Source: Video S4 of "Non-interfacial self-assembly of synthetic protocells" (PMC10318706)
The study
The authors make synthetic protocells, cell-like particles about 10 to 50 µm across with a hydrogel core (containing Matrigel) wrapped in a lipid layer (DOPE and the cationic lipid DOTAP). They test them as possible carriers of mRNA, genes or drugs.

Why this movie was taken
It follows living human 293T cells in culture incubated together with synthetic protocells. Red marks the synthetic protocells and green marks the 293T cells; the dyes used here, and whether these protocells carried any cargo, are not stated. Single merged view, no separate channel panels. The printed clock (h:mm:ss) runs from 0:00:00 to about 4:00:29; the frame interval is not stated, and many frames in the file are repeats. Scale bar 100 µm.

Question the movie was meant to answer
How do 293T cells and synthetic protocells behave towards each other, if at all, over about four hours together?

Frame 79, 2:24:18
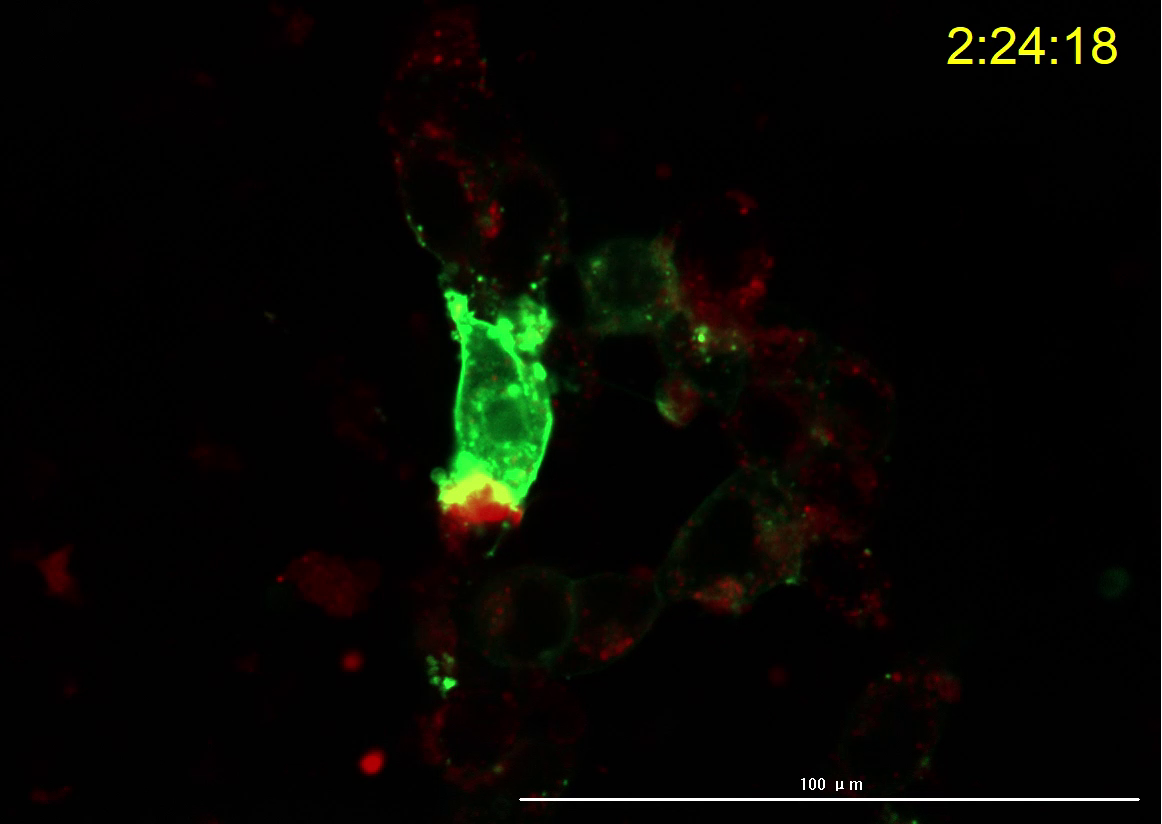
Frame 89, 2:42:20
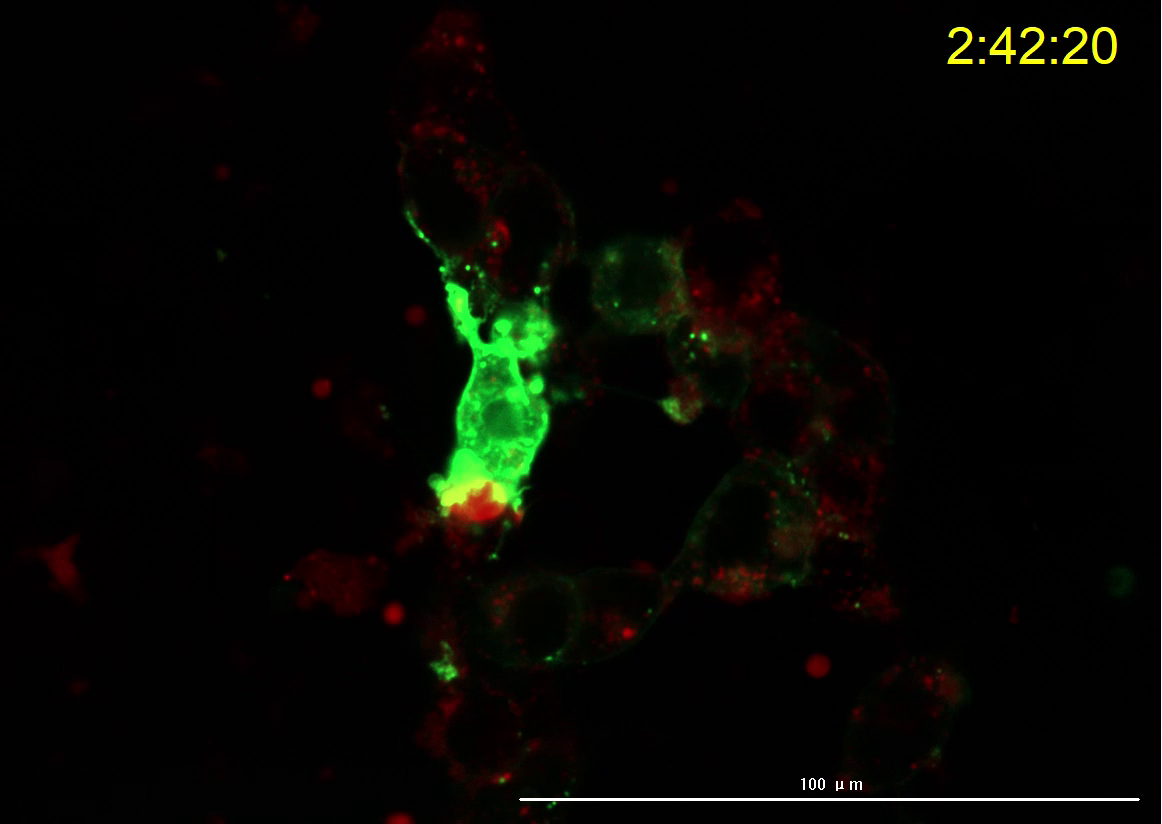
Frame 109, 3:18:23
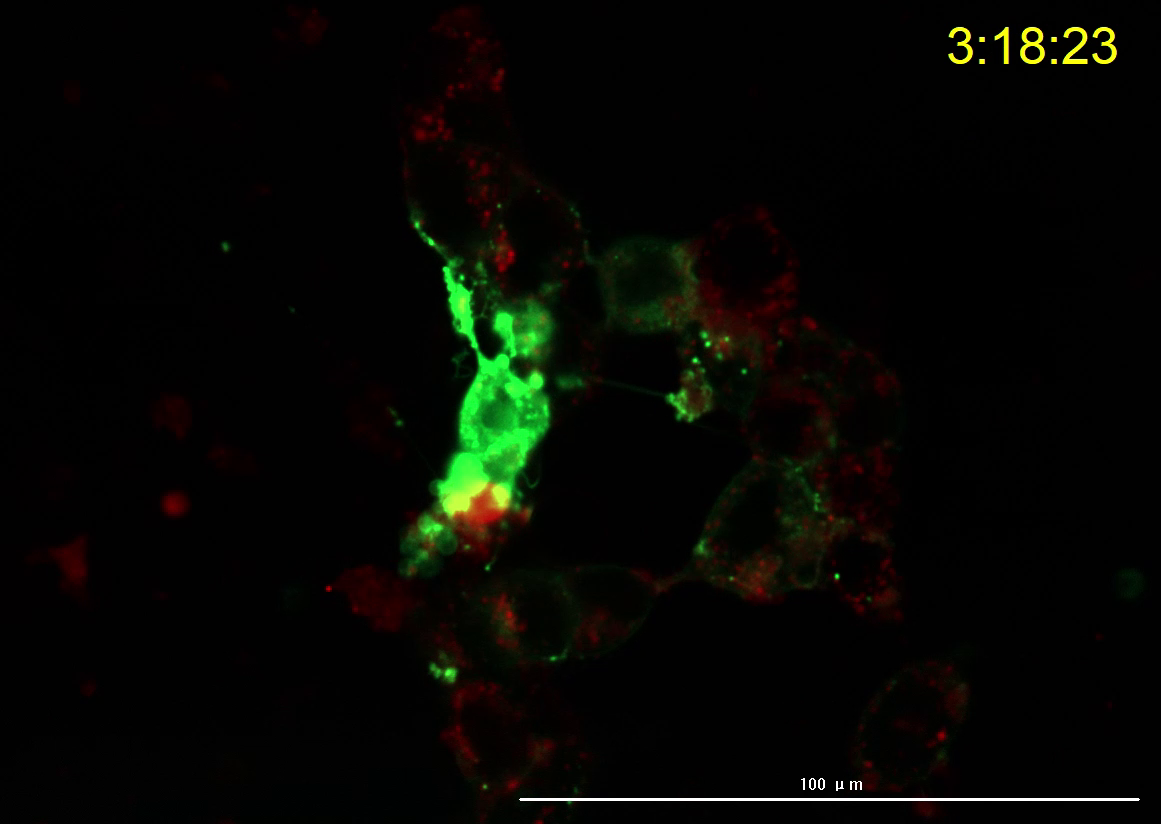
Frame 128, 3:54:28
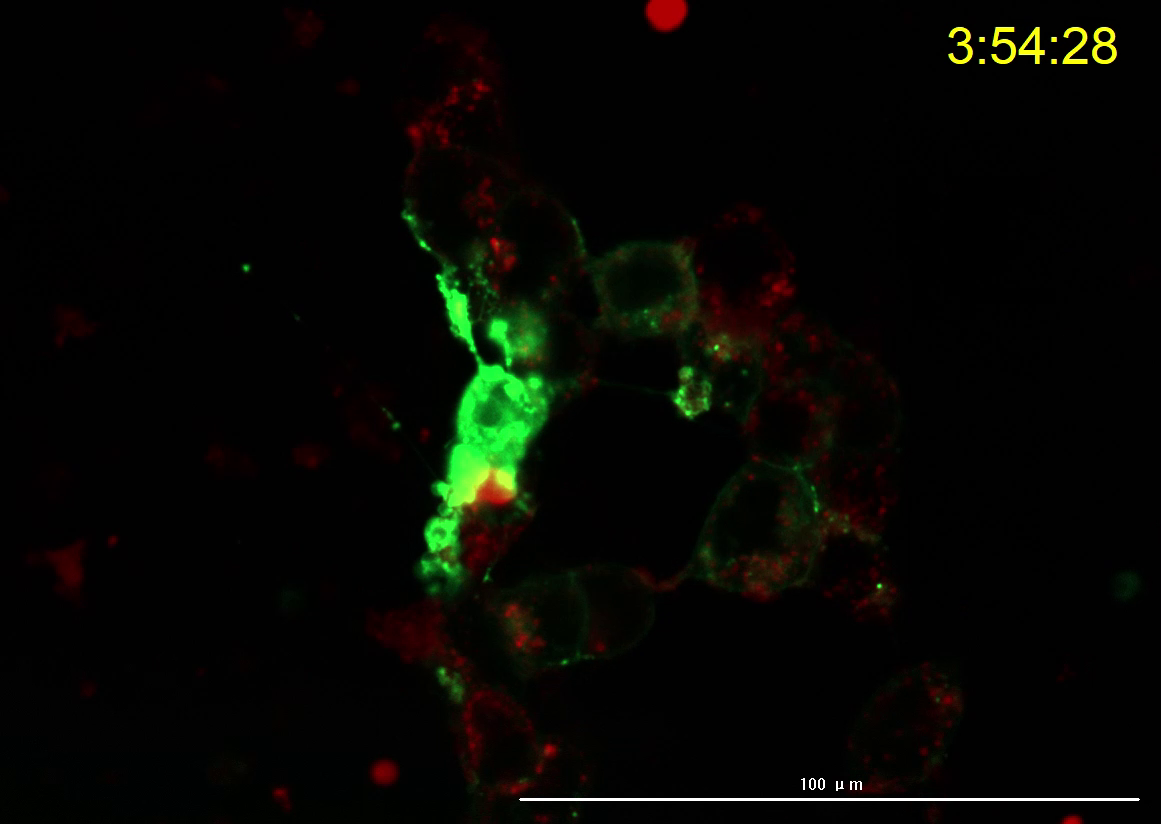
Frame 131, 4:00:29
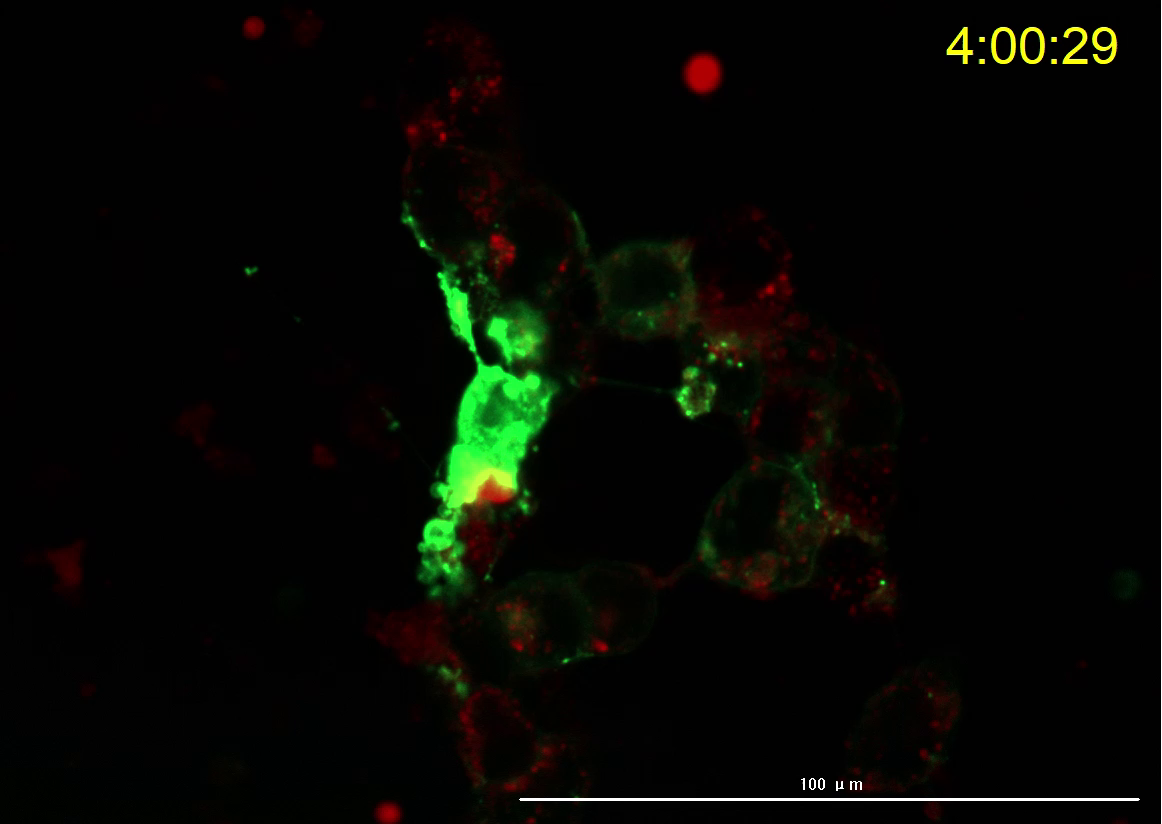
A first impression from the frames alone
A long-stationary protocell debris clump starts moving toward the cells after about 2:30. Seen: for over two hours the clump, including the small bright dot on its far side, hardly moves. From about 2:36-2:48 it shifts in a consistent direction toward the base of the bright cell and the lower neighbours, by roughly 12-15 µm by eye by the end, and comes to lie next to the lowest cells. The star-shaped piece farther out stays put, so stage drift does not explain it. The onset is close to when a ragged fragment of protocell label (2:30-2:42) reaches the cell contact, so that fragment may be a leading piece of this clump or bridge to it. Inference: a cell may be hauling cationic debris inward by a thin protrusion, or the clump may sit on a dim, unlabelled migrating cell. Active gathering of debris would be a cell behaviour that the notes do not describe; they treat the far clump only as staying free of cell marker.

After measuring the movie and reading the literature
Stuck protocell debris later creeps toward the cells
In one movie, one clump of protocell material that sat almost still beside human cells for over two and a half hours came loose at about 2:50 and crept about 12-14 micrometres to the cells in the next hour, while two other debris patches stayed put; what moved it is untested.

The movement is real, but it is one clump in one movie and its cause is untested. The file has no cell-free or fixed-cell control, no cytoskeletal drug, and no transmitted light.

A granular patch of protocell label about 16 µm long lies on the open side of a small group of 293T cells. Measured against fixed debris it shifts by less than about 1.5 µm from roughly 0:12 to 2:48, then travels 12-14 µm down and right by 4:00 and ends against the lower cells. The other two tracked patches, both farther out, stay put, so the stage did not move.

Two details need correcting. The start is between 2:48 and 2:54. And the ragged fragment shows no sign of being a piece of the clump: it is joined by a thin neck at 2:30-2:36, apart by 2:42, and then on the bright cell, while the clump's area is 102 µm² before and 104 after, and the clump stays still while joined. The clump lets go two or three time points after the neck breaks. Whether the pull loosened it is inference.

In the first 12 minutes the far edge advances 3.3 µm and the near edge 1.1 µm, then the whole clump creeps. This looks like peeling from the dish, though summed red also falls by about 13%, so loss or focus may contribute.

For a cell pulling it in: faint signal fills the gap from 3:00, and green debris on the lower neighbour shifts 2-3 µm toward the clump and then back. Against: no thread is visible at onset; the gap signal follows onset, is only a few grey levels and may be blur; dim green shows no steady advance; and the green debris was moving before the clump was.

The main rival was not in the first note. Seven of nine ball displacements point down and right, near the clump's own direction. Balls passed earlier without moving it, and it is much slower, but a partly released clump dragged by flow would look similar. I give cell traction about 45% and flow about 30%.

The source paper mentions only binding and attempted entry; Fig. 3g leaves the clump out. The other five movies are rotating 3-D views and cannot test it. Nearest opened work is macrophages lifting stuck bacteria. What is left as new is only the material and size, in a single event.

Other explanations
1. Medium flow pushes a loosened clump until it lodges (30%). For: 7 of 9 hand-paired ball displacements point 24-62° down-right, close to the clump's 37°; all nine are 6-22 µm per time point. Against: balls pass near the clump at frames 66-89 without moving it; the clump is roughly 5-20 times slower; the last two ball steps (125-131) point 134° and 83° while the clump goes right. There is no cell-free control.
2. The clump sits on, or is, a dim unlabelled migrating cell (10%). For: rear release with a tapering tail. Against: no green rim or nuclear hole, about 100 µm²; no transmitted light, so not excluded.
3. The growing green mass pushes it (7%). For: it lies above and grows at about the same time. Against: the first movement is rightward (0°, frames 92-99).
4. Focus change or a different object (3%). For: area and summed red fall about 13-15%. Against: the same granular shape and dot are traceable to frame 112, and other debris is unchanged.
5. Stage drift: excluded.
Remaining 5%: unlisted causes.

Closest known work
Nearest: PMC3791455 (opened). Macrophages free surface-bound bacteria with a filopodium hook and a lamellipodium beneath; it cites earlier reports of fibroblast and macrophage filopodia pulling targets inward. Same: cell contact frees a stuck object. Differs: professional phagocyte, bacteria, visible protrusions, and no inward hauling of stuck bacteria by filopodia.
PMC2518865 (opened): virus particles carried inward along HeLa protrusions by actin flow. Same: inward transport by a non-phagocytic cell. Differs: 55 nm particles, drug-tested.
PMC10030191 (opened): uptake of 0.8 and 2.4 µm beads by cancer cells; no hauling in the passages read.
PMC6689027 (abstract only): forces on beads at filopodia.
Left as new: only the material and size, one roughly 16 µm protocell clump approaching 293T cells. No such report came up in the protocell searches, which cover titles and abstracts only.

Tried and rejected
Stage drift: rejected with star and second patch. Fragment as a leading piece that tows the clump: not supported, since clump area is unchanged (102, 104 µm²) and the clump stayed still while joined; that the pull loosened it is possible but rests on one event. A thread of cell marker: none seen with green stretched to 0-20 or 0-25 and all channels to 0-18 grey levels, although the spike under the bright cell and dim cell rims are visible at that stretch; a thread below the compression floor is not excluded. Low green inside the clump: not interpreted, likely colour compression. Templates failed at frames 73-76 and 115-122 (balls passing), so segmentation was used there; frames 122-128 include some merged neighbour signal.

